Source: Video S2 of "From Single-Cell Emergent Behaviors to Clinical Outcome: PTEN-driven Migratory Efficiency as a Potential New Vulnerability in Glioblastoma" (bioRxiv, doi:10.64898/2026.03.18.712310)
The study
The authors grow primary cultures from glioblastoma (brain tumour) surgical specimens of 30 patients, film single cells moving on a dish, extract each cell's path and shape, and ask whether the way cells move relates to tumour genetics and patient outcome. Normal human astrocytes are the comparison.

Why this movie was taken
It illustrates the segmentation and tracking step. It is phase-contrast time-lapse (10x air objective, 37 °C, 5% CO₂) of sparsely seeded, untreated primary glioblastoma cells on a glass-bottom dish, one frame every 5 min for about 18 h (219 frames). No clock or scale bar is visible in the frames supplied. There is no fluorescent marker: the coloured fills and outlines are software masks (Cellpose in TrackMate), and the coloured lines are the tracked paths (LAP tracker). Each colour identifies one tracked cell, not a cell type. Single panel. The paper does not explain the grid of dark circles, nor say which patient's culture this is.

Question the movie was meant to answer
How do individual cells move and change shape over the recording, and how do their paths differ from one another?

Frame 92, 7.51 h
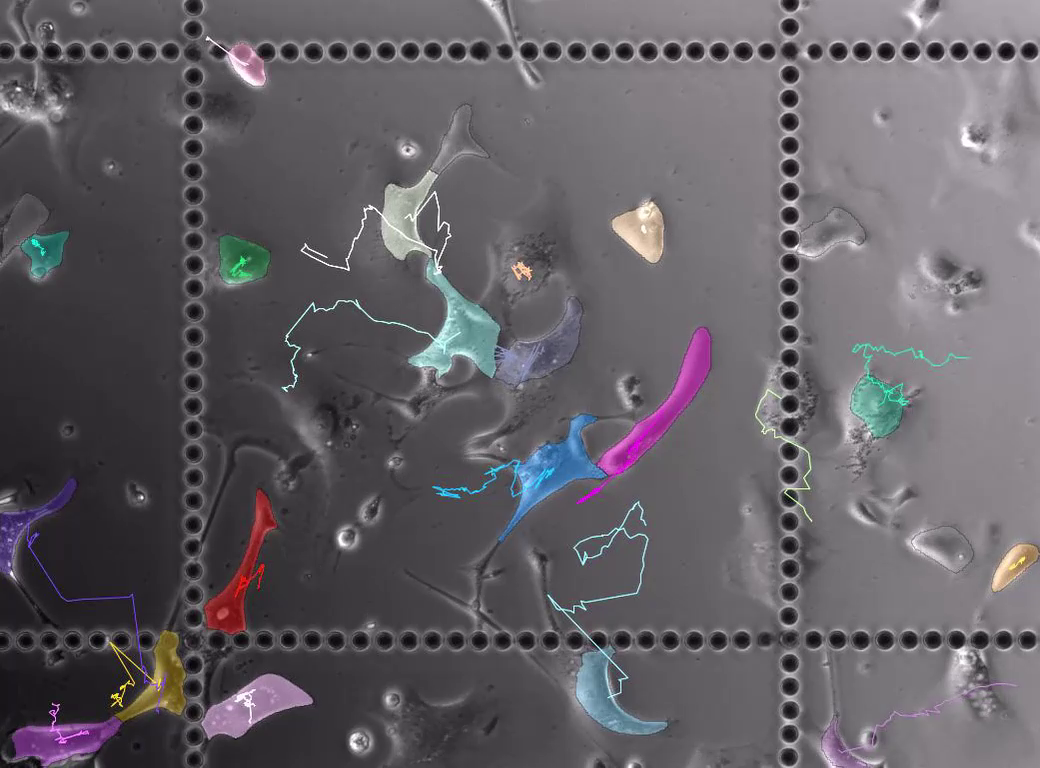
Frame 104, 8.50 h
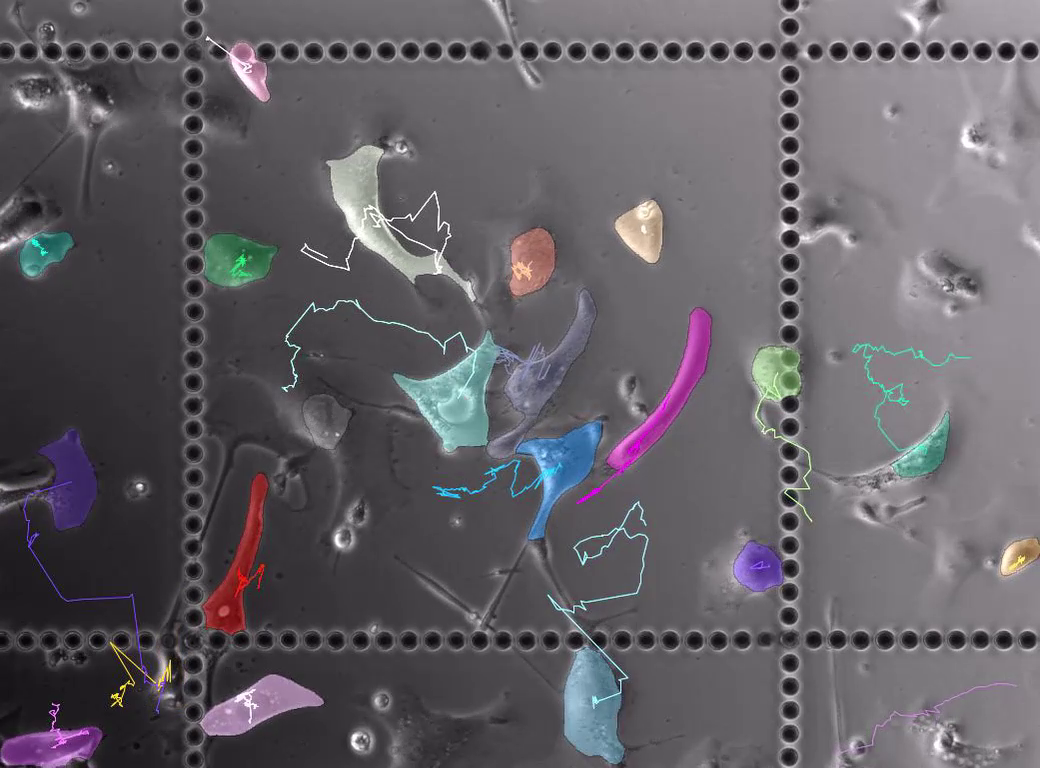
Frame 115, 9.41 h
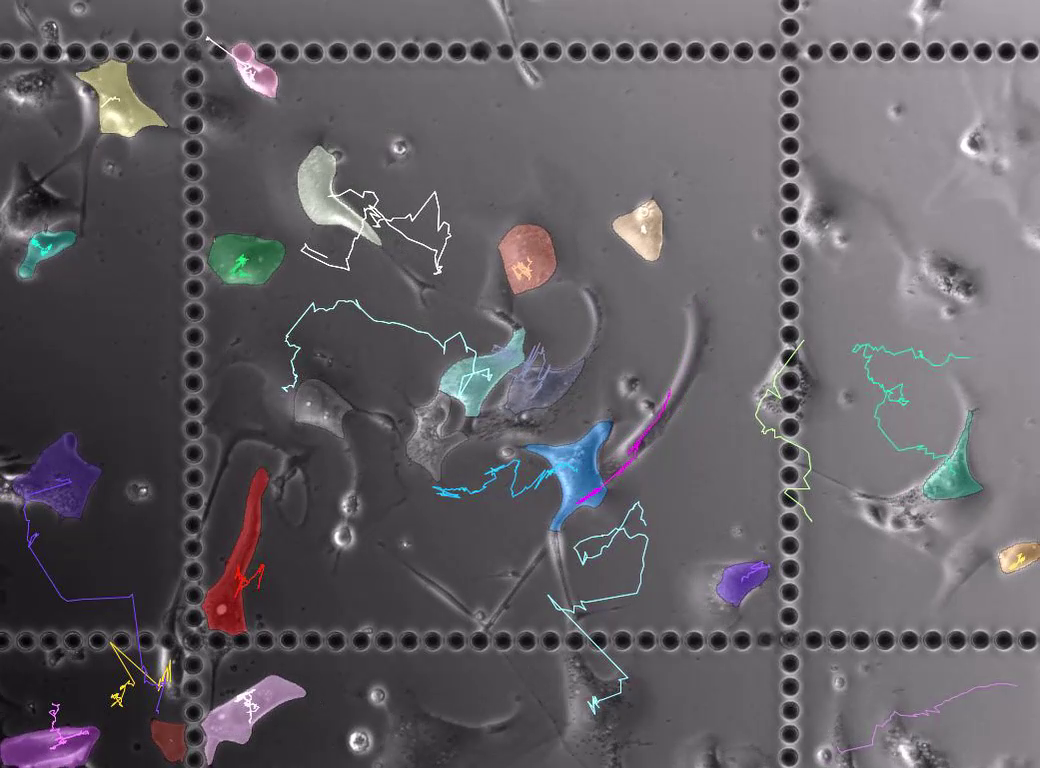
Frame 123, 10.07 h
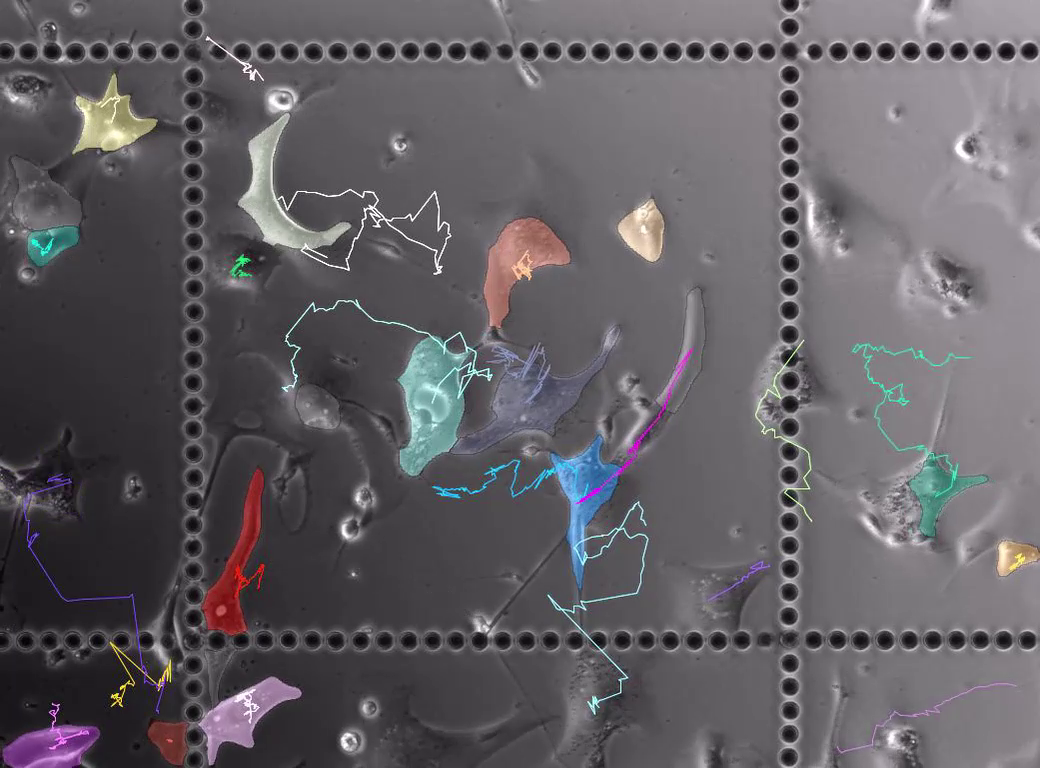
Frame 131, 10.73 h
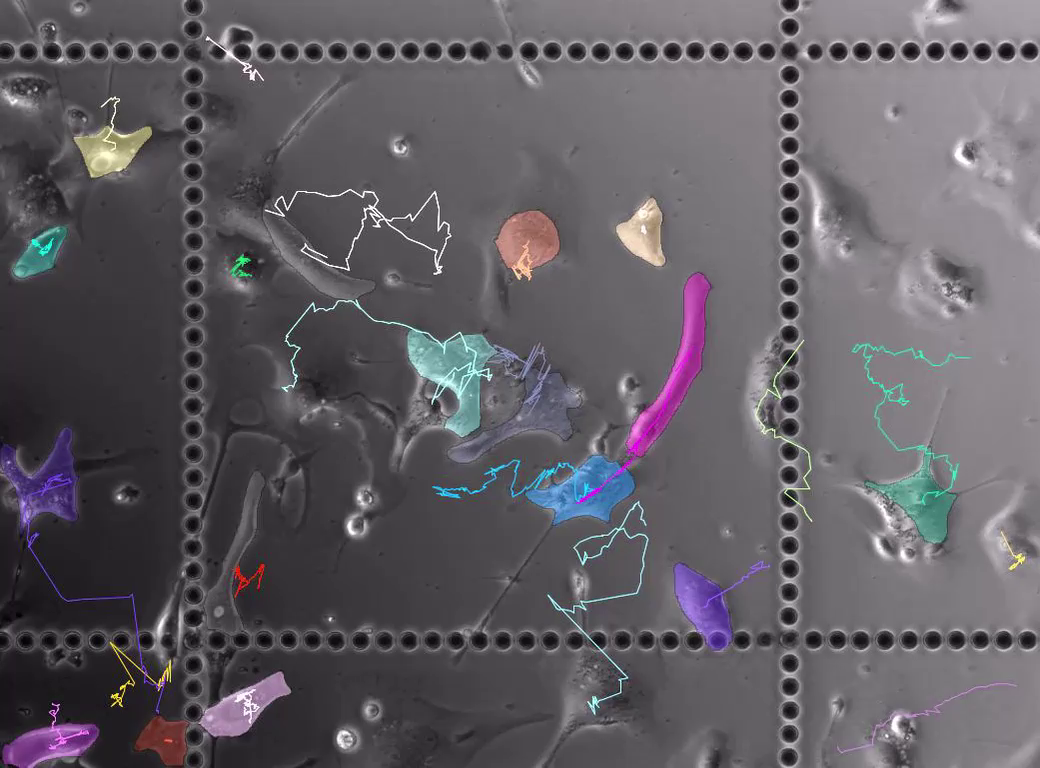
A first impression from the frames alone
A long-lived bridge between two cells, later counted as a migrating cell. Seen: the flat cell is present as a dim disc from the first frame. By about 8.2 h a dark strand runs from it to the neighbour's granular rear, soon after the neighbour moved close. As the cells separate, the strand becomes an arch with thick, twisted strands. It lets go of the neighbour only at about 16.5-16.8 h, then shortens back along the arch. The software outlines it as a separate cell from about 13.2 h. Inference: one contact left a tension-bearing connection lasting up to about 8 h. It could be a retraction-fibre bundle, a tumour-microtube-like process or a nucleus-free fragment. Established: glioblastoma cells can form long intercellular membrane processes. This movie does not show whether cytoplasm or signals pass through this one.

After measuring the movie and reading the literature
Shrinking cell processes tracked as a moving cell
In one film of brain-tumour cells, a strand left as two cells separated joined the shrinking edge of one of them, and the software followed this object, which shows no visible nucleus, for about five hours as if it were a migrating cell.

Limits first. This is one event in one field. The test needed to prove that the connection broke did not work: the score was as high in two of three known contact frames as in the supposed gap. The break is judged by eye. Nuclear, membrane and force tests cannot be run on these files.

Two cells are involved: a broad, thin, mostly unmasked cell and a motile neighbour with a ring-shaped inclusion. Video S1 is the raw version of the same field, offset by one frame, so the event can be followed without coloured masks. Drift is under a pixel over the relevant period.

By about 6 h, two hours earlier than the first reader thought, the neighbour moves away and a fine strand runs from its rear across the flat cell. It thickens and gains a spindle-shaped swelling. Meanwhile the flat cell withdraws. Along its lower stretch the remaining sheet narrows from 23 pixels to 6-7 within about 40 minutes near 11.5-12.2 h, ending as a cord pinned at two rounded bodies. The strand then lies along this cord.

At 11.8-12.3 h the strand's tip looks free beside the neighbour. Soon afterwards the neighbour overlaps the cord and draws out a granular tail, which becomes one arm of the later fork. So the early strand and the forked object are related, but the later object appears to be assembled from several pieces. A single continuous bridge remains possible, at about 18%.

The last link lets go at about 16.5-16.6 h. The tip moves back about 60 pixels in three frames, read by eye, then shortens slowly. This suggests a stretched cord; tension was not measured.

The software outlines the object from about frame 160 to the end, with a mostly cell-sized mask and a centroid that travels about 90 pixels. No nucleus is visible. It is one of about 14-16 masks in sampled frames; a second, over a loop, is doubtful, and the rest were not audited. No general error rate follows.

The paper does not discuss the event in the passages read, and says every trajectory was manually reviewed. Whether this one was kept is unknown. Bridges left when touching cells separate are already described (PMC13237313). What remains is one example of a known kind, with a practical warning for tracking.

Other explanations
One continuous bridge (thick nanotube or tumour-microtube-like) from about 6 h to 16.5 h: about 18%. For: the strand forms as the cells separate and persists; the gap is by eye only and the measured test was uninformative. Against: free-looking tip at raw 144-151 and renewed overlap. It could also coexist with the sheet collapse.
Anucleate fragment: under 5%. It still appears attached at its upper-left end at raw 219.
Small nucleated migrating cell: about 2%. No nucleus seen and it assembles from visible processes.
Mask or display artefact with nothing beneath: excluded by the raw video.

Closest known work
Nearest: PMC13237313 (opened), a review stating that cells once in contact can migrate apart and leave membrane bridges that become nanotubes. Same: a strand remains as cells separate. Left as new: only this example, in which the strand lies along a collapsing sheet edge and the result is tracked as a cell.
PMC12916726 (passages): tumour microtubes in glioblastoma cultures with time-lapse of cells moving along them; no such movement was noted here.
PMC7226329 (passages): review; tumour microtubes longer and wider than nanotubes.
PMC10598779 (abstract opening only): GFAP in nanotubes between glioblastoma cells.
PMC13131665 (passages): segmentation model comparison; passages read do not address tracked processes.

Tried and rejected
Threshold-path continuity score: failed its contact control, not used. Automatic sheet width before raw 140: unusable. Accepting the connection as proven continuous: not supported by eye, though not excluded. Stage drift: no more than about 0.8 px over raw 75-219, too small to explain the movement. A nucleated cell: none seen.
Side observation, not pursued: thin dark filaments that change place between frames are conspicuous from about raw 172. They could be microbes or debris, so late behaviour needs caution.

